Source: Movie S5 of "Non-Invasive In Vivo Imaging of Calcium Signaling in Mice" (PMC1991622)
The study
The authors made transgenic mice expressing GFP-aequorin targeted to the mitochondrial matrix, switched on in all tissues by crossing with PGK-Cre mice. After injection of its substrate, coelenterazine, the reporter emits green light when it binds calcium. Light is collected from outside the body by a photon-counting camera, with no excitation light.

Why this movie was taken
It is part of the experiments on seizures induced by kainic acid in non-anaesthetised pups. A 7-day-old pup received coelenterazine intraperitoneally, then kainic acid (25 mg/kg, intraperitoneal) about 2 h later. This recording is from about 50 min after the kainate-induced seizure. The greyscale picture of the pup is a single video image taken at the start, so it cannot show later movement. The pseudocolour overlay is bioluminescence (scale 0.01–0.1 photons/pixel), smoothed to 1 mm. Each frame is 2 s of collected light; the printed clock runs from 0 to 96 s. No scale bar is visible.

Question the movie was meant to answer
Where on the body is calcium-dependent light emitted at this stage after kainate, and does its distribution or intensity change over time?

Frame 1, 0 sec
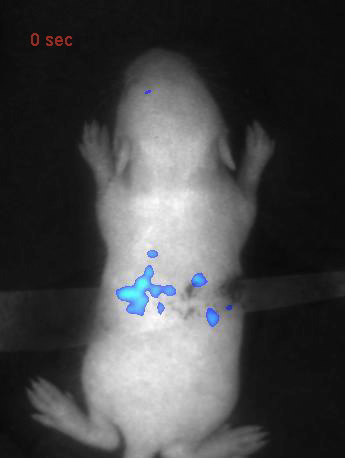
In every tissue of this pup, mitochondria carry GFP-aequorin in their matrix. When a cell's cytosolic calcium rises, the mitochondrial uniporter takes some of it up, which speeds ATP production; here calcium also triggers the coelenterazine-charged reporter to emit a photon, and that reporter molecule is then spent. In skeletal muscle, a motor neuron's command releases calcium from the sarcoplasmic reticulum, and mitochondria beside the release sites sense it. Kainate overexcites neurons through AMPA/kainate-type glutamate receptors, so seizure discharge can reach muscle through spinal motor neurons. The recording asks which tissues still show calcium activity about 50 minutes after the seizure.

At this moment, light comes mainly from the mid-trunk. The strongest emission forms a branched patch on one side, with smaller foci across the midline, all in the lower part of the scale. The study's seizure recording opens with a similar lopsided mid-trunk pair before head and limbs light up, so this pattern need not be an after-effect of the seizure. Tonic trunk muscle, diaphragm or abdominal organs could supply it. So could calcium-independent light, since intraperitoneal coelenterazine-h glows weakly even in mice without a reporter (PMC13354569). The limbs are silent, and the head shows only one near-threshold speck, too weak to call brain activity. Skull and scalp absorb light, so a quiet head does not mean quiet neurons. With so few photons in 2 s, the patch's fine branches need not trace anatomy.

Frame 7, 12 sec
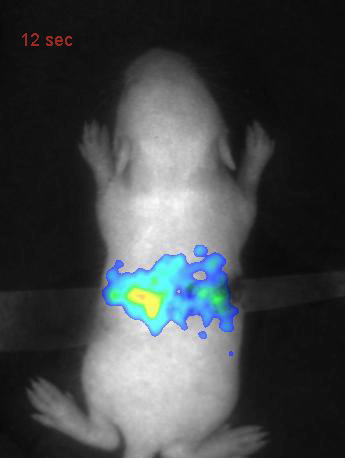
Calcium is now entering mitochondria faster across a belt of the mid-trunk, and the rise builds over about 10 s before levelling. The initially active side intensifies first, with a core in the upper part of the scale by 8 to 12 s. The opposite flank follows more weakly. The two zones touch briefly at 4 s, part at 6 and 8 s, and merge across the midline at 10 and 12 s. Because each aequorin is spent when it fires, sustained brightening means that fresh reporter keeps meeting calcium. A single twitch should fade within a frame or two, so repeated or prolonged trunk muscle contraction is more likely, perhaps driven by lingering spinal hyperexcitability after kainate. Breathing muscles or abdominal organs remain possible.

This build-up makes steady calcium-independent coelenterazine light an unlikely main source of the rise, though some could underlie it. The midline bridge may be partly scattered light crossing the display threshold, so it does not show calcium activity spreading from cell to cell. Limbs stay silent, and the head speck did not return, so it was probably noise.

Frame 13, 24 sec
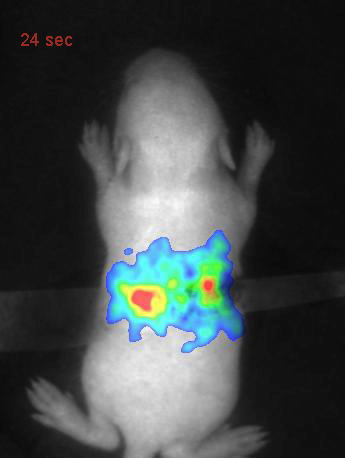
Two sources on either side of the mid-trunk are now taking up mitochondrial calcium more strongly, each on its own time course. The initially dominant side waxes and wanes, dipping at 16 s and less deeply at 20 s, then reaches the top of the scale over its largest area at 24 s. The opposite flank climbs more steadily from a low at 14 s and gains its own intense focus by 24 s. Small frame-to-frame swings could be photon-counting noise, but the flank's 10 s climb is probably real.

The zones separate at 16 s before rejoining, so the earlier merger was not a stable state, which supports two sources whose light overlaps. Paired trunk muscles under strengthening, partly independent motor drive would fit. Individual breaths are too fast to resolve in 2 s, though sustained breathing effort or gut and liver activity remains possible, as does straining against the strap at this level. Head and limbs remain below detection, so there is no sign of a whole-body convulsion.

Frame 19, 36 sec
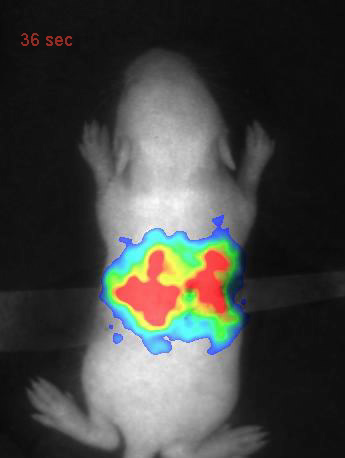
Calcium entry into mitochondria is accelerating on both sides of the mid-trunk, fastest in the last 4 s. The initially dominant side strengthens to 30 s, falls back at 32 s, then expands sharply. A headward extension, only a small focus at 32 and 34 s, becomes a broad lobe at 36 s. The opposite flank, a narrow strip at first, grows more steadily and has a broad core at the top of the scale by 34 s.

The active belt's outer limits change far less than its cores, so the same region is working harder rather than recruiting distant tissue. Aequorin's light rises more steeply than calcium itself, so a modest further calcium rise could explain much of this surge. The late joint increase suggests drive shared by both sides, which qualifies my earlier emphasis on independence. Sustained bilateral trunk contraction still fits best, though abdominal organs remain possible. Saturated cores hide the true peak; head and limbs remain below detection.

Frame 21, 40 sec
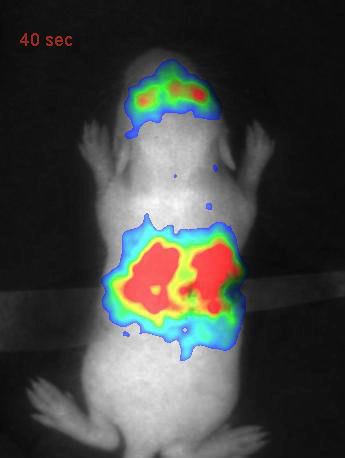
Tissue in the front of the head has now joined the trunk in taking up mitochondrial calcium. Undetectable at 36 s, the head shows weak patches on both sides at 38 s. By 40 s they form a band ahead of the ears with three foci, one near the top of the scale. The speed and two-sidedness suggest a burst of neural activity, since slow substrate delivery would not switch on this way. Facial, jaw or whisker-pad muscles driven by brainstem motor neurons are likely candidates. Forebrain discharge is possible, but a surface view cannot separate it from overlying muscle, and the head may have moved since the still picture.

The trunk's saturated cores change little at 38 s, then broaden headward on both sides at 40 s. The neck stays dark apart from probable noise specks, so a shared neural command fits better than spread through tissue. Distant tissue has now been recruited, unlike at 36 s, but with silent limbs this remains a partial motor event.

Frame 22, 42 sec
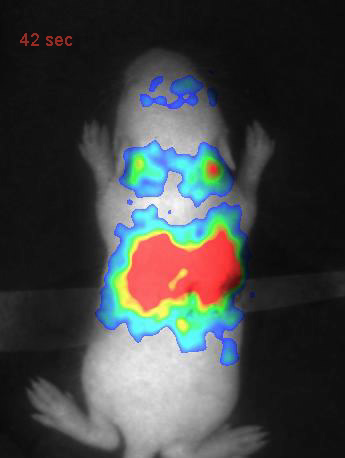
Muscles of the neck and perhaps the shoulder girdle are probably being driven now, just as the head's burst subsides. The neck, almost dark at 40 s, shows mitochondrial calcium signal on both sides behind the ears, with one focus near the top of the scale. That focus lies where a speck sat at 40 s, so the speck I called probable noise may have been its onset. Brown fat lies nearby, but this paired switch-on within 2 s suits motor drive better.

The front of the head falls to faint patches. Calcium leaving the matrix would dim aequorin steeply, though spent reporter could contribute. Residual light there argues against the whole source having moved backward with the head, but movement remains possible. The trunk's saturated cores fuse across the midline, so its drive persists, while a dark gap still separates it from the neck. Shifting recruitment by brainstem and spinal motor circuits probably explains this, with paws and hindlimbs still silent.

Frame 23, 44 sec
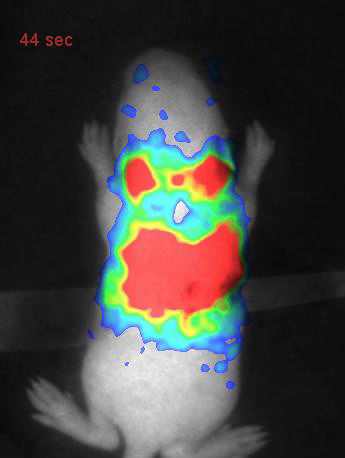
Muscles of the neck and shoulder girdle are probably now under strong drive on both sides, as mitochondrial calcium uptake surges there within 2 s. Both paired foci have expanded into cores at the top of the scale, and a smaller one has appeared at the midline. The near-matching rise on the two sides fits a shared brainstem or spinal command, perhaps extending the neck or bracing the shoulders. The last dark gap lies roughly between the shoulder blades, which argues against interscapular brown fat as the main source.

The trunk's core fills in and widens slightly, so its drive persists as the neck joins. The weak bridge between them may be scattered light as much as active muscle. The band at the front of the head fades to specks, but a weak pair of foci appears farther forward, one on each side of the snout, where whisker-pad or other facial muscles lie. The one on the side of the weaker initial trunk source falls outside the pup's outline in the still picture, so the head has probably turned or shifted since it was taken. Movement could also have carried some light backward, but the neck now outshines what the head emitted at 40 s, so new activity is needed too. Paws and hindlimbs remain silent.

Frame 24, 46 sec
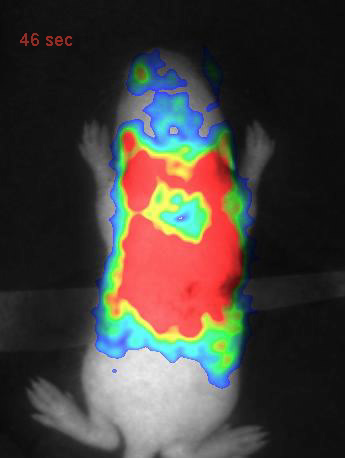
Axial muscles from neck to mid-trunk are now probably contracting together, as mitochondrial calcium uptake intensifies along both flanks. The paired neck cores fuse across the midline and join the trunk core broadly on one side, nearly touching it on the other. Since separate foci grew before merging, converging motor drive fits better than a wave through tissue, although overlapping scattered light exaggerates the joins. Continued brightening shows that the reporter is not yet exhausted there.

The area between the shoulder blades brightens but remains weakest, either because its tissue is less active or because the overlying brown fat absorbs light.

Both snout foci strengthen into mid-scale, one on the snout and its partner beside it, still outside the outline in the still picture. A two-sided rise fits facial or whisker-pad muscles driven from the brainstem, on a head that has shifted toward the partner's side. Weak light over the crown may be scatter from the neck or neural activity. Trunk activity edges rearward, but the rump, paws and hindlimbs stay silent.

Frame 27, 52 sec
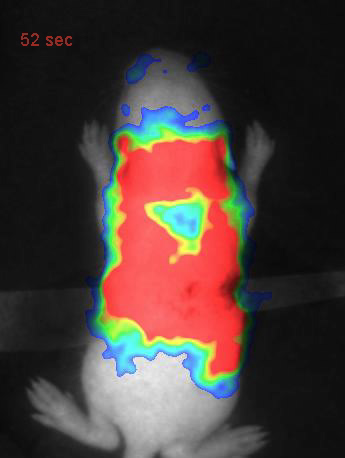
Axial muscles along the neck and trunk are probably now held in sustained or rapidly repeated contraction. By 48 s mitochondrial calcium signal saturates continuously down both flanks, and this persists to 52 s. Because mitochondria release calcium more slowly than muscle cytosol clears it, as also seen in zebrafish trunk muscle (PMC6862566), closely spaced twitches could look like one tonic contraction. The saturated display also hides whether calcium is still climbing.

Recruitment continues rearward, mainly on one side: separate foci on that lower flank strengthen and join the saturated core by 52 s. This lopsided advance suggests that spinal segments are not driven equally, although a bent posture or shifted abdominal organs could contribute.

The area between the shoulder blades stays dim in nearly the same place, fitting an anatomical cause such as absorbing brown fat or less active tissue. Crown light recedes while the neck stays intense, so neck scatter alone now poorly explains it. Both snout foci persist: the one outside the still outline leads at 48 s, its partner leads at 50 s, and both weaken at 52 s. Two steady positions trading strength fit paired facial muscles better than noise. The rump and hindlimbs remain silent.

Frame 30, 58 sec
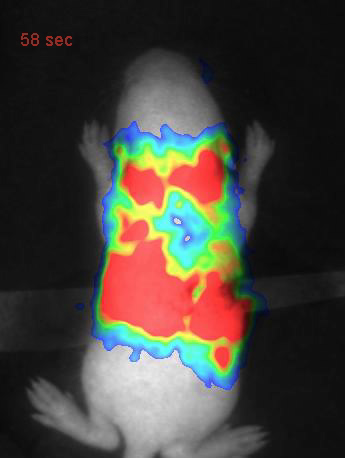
The drive to neck and trunk muscles is probably weakening, and mitochondria are now clearing calcium faster than they take it up. The decline is already visible by 54 s, when the centre of the dim area between the shoulder blades falls below detection; saturation may hide an equal fall elsewhere. It becomes obvious between 56 and 58 s, as the continuous core breaks into paired neck foci, patches at shoulder level and two large trunk cores.

The joins between regions fail first, consistent with them having been partly overlapping scattered light. The trunk, active longest, holds its signal better than the later-recruited neck and shoulders. Spent reporter should have dimmed the trunk first if loading were similar, so falling calcium is the better explanation, probably via mitochondrial sodium-calcium exchange. Aequorin's steep response would exaggerate a modest fall.

The rearward advance also retreats, leaving one isolated flank focus at 58 s. Crown light is gone and snout light nearly so, while the hindlimbs remain silent.

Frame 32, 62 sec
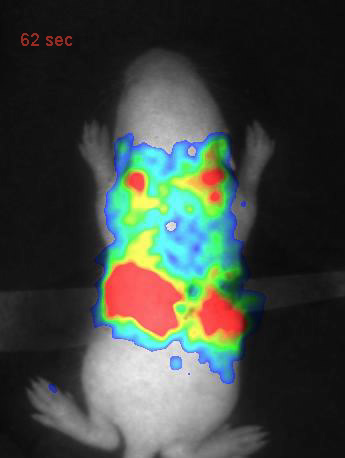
Neck and trunk muscles are probably still relaxing, with mitochondria releasing calcium faster than they take it up. The paired neck cores fragment at 60 s and shrink to small lateral foci by 62 s, while the shoulder patches drop out of saturation. The neck's saturated area took about 8 s to build to its maximum at 50 s and needed about as long again to fall by half. In the study's movie of a newborn's startle, light from the same kind of reporter is gone within about 0.2 s. That was one brief jerk, but it suggests that this long fade mainly follows tapering motor drive. Slow matrix clearance could add to it, since reports for mouse leg muscle differ, some extending to tens of seconds (PMC6862566).

The two trunk cores shrink less and separate across the midline, again as two sources. The lower-flank focus loses its peak by 60 s and is weak by 62 s, so later-recruited regions continue to fade first. Most of the belt still emits, so calcium activity has declined without ending.

Head specks at 60 s do not persist. A near-threshold speck over one forearm could be weak muscle activity or scatter; the single hindpaw speck is probably noise.

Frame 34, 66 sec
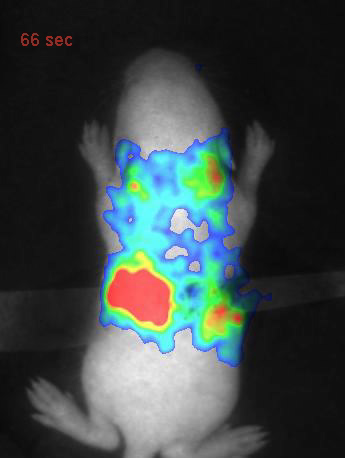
Calcium is still falling in the mitochondria of neck and trunk tissue, but the two sides of the trunk are now parting. The weaker core drops out of saturation almost completely, leaving two small peaks by 66 s, while the stronger one shrinks only modestly. My earlier view that the longest-active trunk outlasts later-recruited regions therefore holds for one side only.

Equal fractional decline would expose the weaker side first, and saturation hides how far the stronger has dimmed. Persistent one-sided motor drive is also plausible, as is slower calcium activity in an underlying abdominal organ.

The neck foci keep dwindling, one more than the other, and gaps reopen between the shoulder blades and behind them, where signal was already weakest. Weak patches along one forelimb and its paw at 64 s follow the 62 s forearm speck, so brief muscle activity there is possible, but they vanish by 66 s. The hindpaw speck did not return, supporting noise.

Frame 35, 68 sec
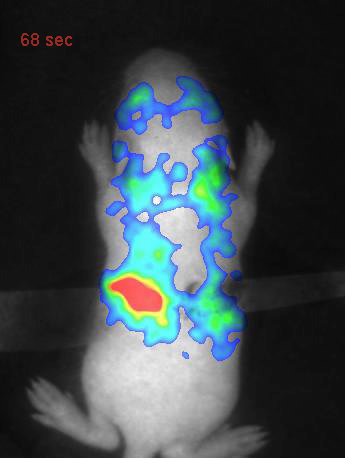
Tissue in the front of the head is taking up mitochondrial calcium again, just as the neck and trunk keep relaxing. Almost dark at 66 s, the head now shows paired patches joined by a thin midline bridge, in much the same region as at 40 s but only reaching mid-scale. Scatter from the neck cannot explain this, because the neck is dimming and a dark gap separates them. The return also shows that the first burst did not exhaust the head's reporter. Renewed brainstem drive to facial and jaw muscles is likely, with forebrain discharge still possible; either way, head and trunk activity are not locked together.

The neck loses its last peaks, and the gap between the shoulder blades widens rearward, leaving signal along both flanks. The stronger trunk core shrinks by more than half and the weaker side falls to mid-scale. This shared decline weakens my 66 s suggestion of persistent one-sided drive: saturation was probably hiding the stronger side's fall. Hindlimbs remain silent.

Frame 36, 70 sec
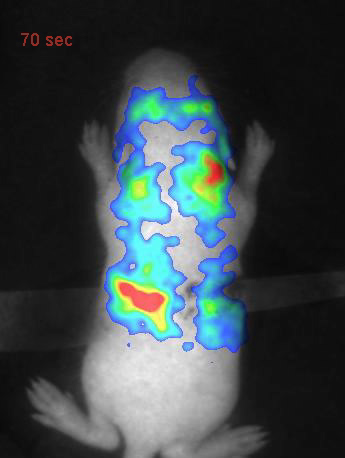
Neck muscles are probably being driven again, as mitochondrial calcium uptake overtakes clearance there while the trunk goes on declining. Both neck foci strengthen within 2 s, one much more than the other: it reaches the top of the scale, while its partner rises only into the upper scale. The relaxation I described at 68 s has therefore reversed in the neck, and its reporter was not exhausted.

The stronger neck focus lies on the side where the trunk is weaker, and that flank's signal breaks up between them, so neither trunk scatter nor drive to one whole side explains it. The head's paired patches consolidate into a band and extend back past the ears, leaving the crown largely dark.

Head activity again precedes the neck's rise by about 2 to 4 s, as at 38–42 s, hinting at a repeated brainstem motor sequence. This time the head persists and the trunk stays out: the saturated part of its stronger core shrinks by about 40%. Hindlimbs remain silent.

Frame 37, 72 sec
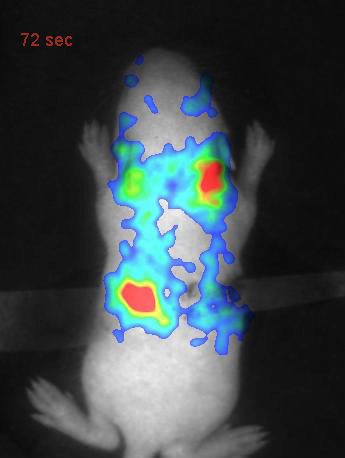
Motor drive is probably moving from head to neck again, with mitochondrial calcium uptake now spanning the neck as the head's burst collapses. The head band falls from mid-scale to scattered weak patches within 2 s, so its persistence at 70 s was only a brief overlap. This second head-then-neck sequence, as at 40–42 s, strengthens the case for a repeated brainstem motor pattern, although two occurrences could be chance. Head retraction might also shift light backward, but both sources were visible together at 70 s, so movement alone cannot explain the sequence.

The stronger neck focus is still rising: its saturated area more than doubles, while its partner weakens a little, so drive has become more one-sided. Signal nonetheless fills the midline between them, so dorsal neck muscles there may have joined, unless the saturated side simply scatters more light inward.

The trunk still does not follow: its stronger core holds about the same saturated area in a rounder shape, and the opposite flank loses its mid-scale focus. The area between the shoulder blades remains dark and the hindlimbs silent.

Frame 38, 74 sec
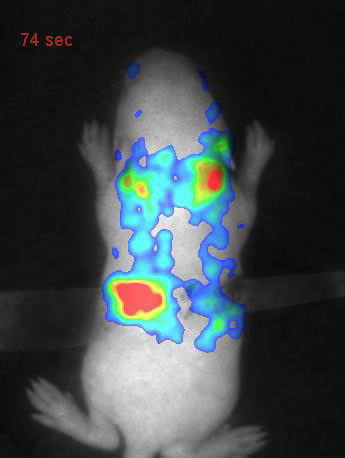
Trunk tissue is probably beginning to take up mitochondrial calcium faster again, while activity in the neck is held rather than still rising. The stronger trunk core, compact at 72 s, broadens toward the midline at the top of the scale, and the opposite flank regains a small mid-scale focus. The trunk may therefore be joining the neck after a delay, so my 72 s statement that it did not follow may have been premature. One 2 s step could still be fluctuation, and independent drive to trunk muscle or activity in an abdominal organ would look similar.

In the neck, the stronger focus loses saturated area while its partner gains two small peaks, so the sides become more even. This could be motor drive shifting between paired muscles, or photon noise around a steady contraction. The head falls to isolated specks, confirming that its second burst was brief. The area between the shoulder blades stays dark and the hindlimbs silent.

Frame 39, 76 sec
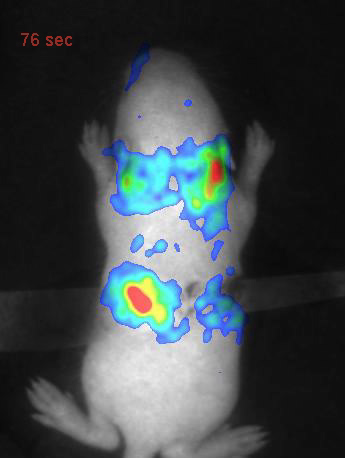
Mitochondrial calcium is falling again in the trunk and along both flanks while the neck keeps its signal, so the two regions are now clearly separate. The stronger trunk core loses well over half its saturated area and the opposite flank loses its mid-scale focus. The rise I read at 74 s as the trunk perhaps joining the neck was therefore probably a brief fluctuation, or at most a short burst.

The flank signal linking neck to trunk breaks into a few weak islands. It was already low on the scale, so a small calcium decline, amplified by aequorin's steep response, together with less scattered light from the dimming trunk, could explain its loss.

The stronger neck focus stays saturated, with a mid-scale extension toward the shoulder, while its partner loses one peak. Continued, lopsided motor drive to neck muscle is likely, though slow matrix clearance could prolong the signal. A weak patch runs along one edge of the snout, where one of the paired foci lay at 44–52 s. That match favours a little facial muscle activity over noise. The hindlimbs remain silent.

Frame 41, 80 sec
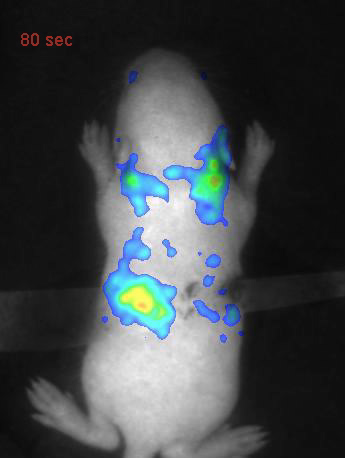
Neck muscles are probably relaxing again, and matrix calcium is now falling in neck and trunk together. The weaker neck side loses its peaks by 78 s and keeps only a small focus at 80 s, while the stronger side stays saturated at 78 s and drops to mid-scale by 80 s. This second neck episode is therefore shorter and weaker than the first, as a brief burst of motor drive would be. The neck's separation from the trunk at 76 s now looks like a lag in decline.

The midline neck signal disappears as both sides dim, so it was probably partly scattered light rather than separately recruited dorsal muscle.

The stronger trunk core leaves saturation by 80 s, so its fall no longer rests on saturated area alone, and the opposite flank breaks into weak islands. Falling calcium best explains this shared decline, though spent reporter may contribute in the long-active trunk. Weak snout light moves to the other side at 78 s and shows as a faint pair at 80 s. Both places match the paired foci of 44–52 s, so slight activity of facial muscles on both sides fits better than noise. The hindlimbs remain silent.

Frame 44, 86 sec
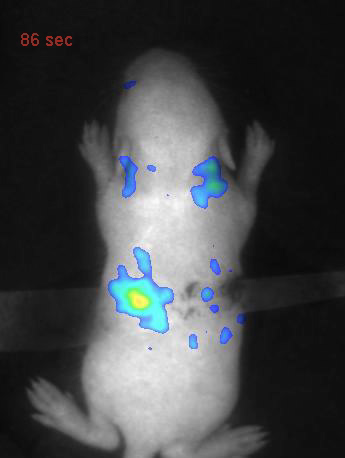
Neck muscles are probably still relaxing, and matrix calcium there is nearing the detection limit, while one side of the trunk stays active. The weaker neck side loses its mid-scale focus by 82 s and shrinks to a thin strip. The stronger side fades more slowly, with its clearest drop between 84 and 86 s, as expected if drive has ended and mitochondria are exporting calcium.

The trunk core contracts but keeps an upper-scale peak, now unsaturated, so its slower fall is no display artefact. This revises my 80 s picture of a closely shared decline and revives a persistent one-sided source: tonic trunk muscle activity or an underlying abdominal organ. Emission is again mainly one-sided in the trunk, as at the start, though still brighter.

Islands on the opposite flank change place from frame to frame, so they probably mark sparse photons near threshold. Snout specks do not build into a third head burst, and the hindlimbs remain silent.

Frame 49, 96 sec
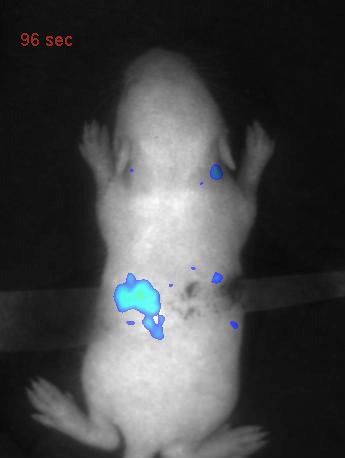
The neck and trunk motor episode has now largely ended, probably because motor drive has stopped and mitochondria have cleared most of the calcium taken up in the neck. The weaker neck side drops out by 92 s, leaving only a near-threshold speck at 96 s, while its partner shrinks to one small focus. The head stays silent, with no third burst.

The one-sided trunk source behaves differently: its peak dips at 88 s, recovers from 90 to 94 s and falls to mid-scale at 96 s. The earlier recovery means this last drop may be only fluctuation. Emission is returning toward its starting pattern, suggesting a widespread episode over a persistent local source. Tonic trunk muscle or an abdominal organ could supply it, with some calcium-independent coelenterazine light possible.

A weak focus recurs low on the opposite flank from 88 to 96 s, so my dismissal of all that flank's islands as sparse photons was too broad. The hindlimbs remain silent.

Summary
Throughout the pup, mitochondria carry aequorin that emits light when calcium enters the matrix, so light probably marks where contracting muscle, or another active tissue, raises calcium. Each reporter fires once, so sustained light needs unspent reporter. At 0 s, a weak, mainly one-sided mid-trunk source is active. Trunk calcium uptake builds bilaterally from about 10–12 s and surges by 36 s. The front of the head joins at 38–40 s, then the neck at 42–44 s, with paired snout foci from 44 to 52 s. By 48–52 s both flanks are saturated from neck to trunk, probably reflecting axial muscles under brainstem and spinal drive. From 54–58 s the signal breaks up, probably as motor drive tapers and mitochondria clear calcium. A smaller head burst at 68–70 s precedes renewed neck activity at 70–76 s, without a lasting trunk response. By 96 s, emission nears its starting pattern: a one-sided trunk patch and a faint neck focus. Hindlimbs show no sustained signal.

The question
The movie partly answers the question. Location and change over time are clear at body-region level: light begins in the mid-trunk (0 s), strengthens there (24–36 s), appears in the head and neck (38–42 s), fills neck and trunk (48–52 s), then declines (58–96 s), with a second head and neck episode (68–76 s). The rump and limbs, strongly lit in the study's seizure recording, stay almost dark here. Intensity is less certain, because saturation hides the peaks and reporter consumption is unknown. The tissue is not identified: muscle fits best for the episode, but organs, brain and some calcium-independent light remain possible. Light beside the snout, outside the still outline, suggests that the head moved, so positions on the picture are approximate. Without EEG or an untreated control, neither seizure discharge nor a kainate effect is established.

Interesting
Head activity precedes neck activity twice, at 38–42 s and 68–70 s. This could be a repeated brainstem motor sequence; confidence is low to moderate, since two occurrences may be chance and the head probably moves. The paired snout foci, one leading at 48 s and the other at 50 s, suggest facial or whisker-pad muscles. Simultaneous video, EEG and facial and neck EMG in several pups would test it.

One mid-trunk source is present at the start, outlasts the episode and remains at 96 s, while the neck is stronger on the other side. A similar lopsided pair opens the study's seizure recording, before head and limbs light up, so the source may be a standing one rather than an after-effect of the seizure. That it persists is fairly certain; its identity is not. Tonic muscle, an abdominal organ, perhaps the stomach, or substrate background, which occurs in mice without a reporter (PMC13354569), could supply it. A reporter-free littermate given coelenterazine, neuromuscular blockade under ventilation, and imaging of exposed organs would separate these.

The neck's saturated area builds in about 8 s, to 50 s, and takes about 8 s more to fall by half. In the study's newborn startle movie the signal is gone within about 0.2 s, so the slow fade probably follows tapering motor drive more than matrix clearance; confidence is moderate, because long contraction may load mitochondria more heavily. Neck EMG during the fade, and graded nerve stimulation with and without inhibition of mitochondrial sodium-calcium exchange, would test it.

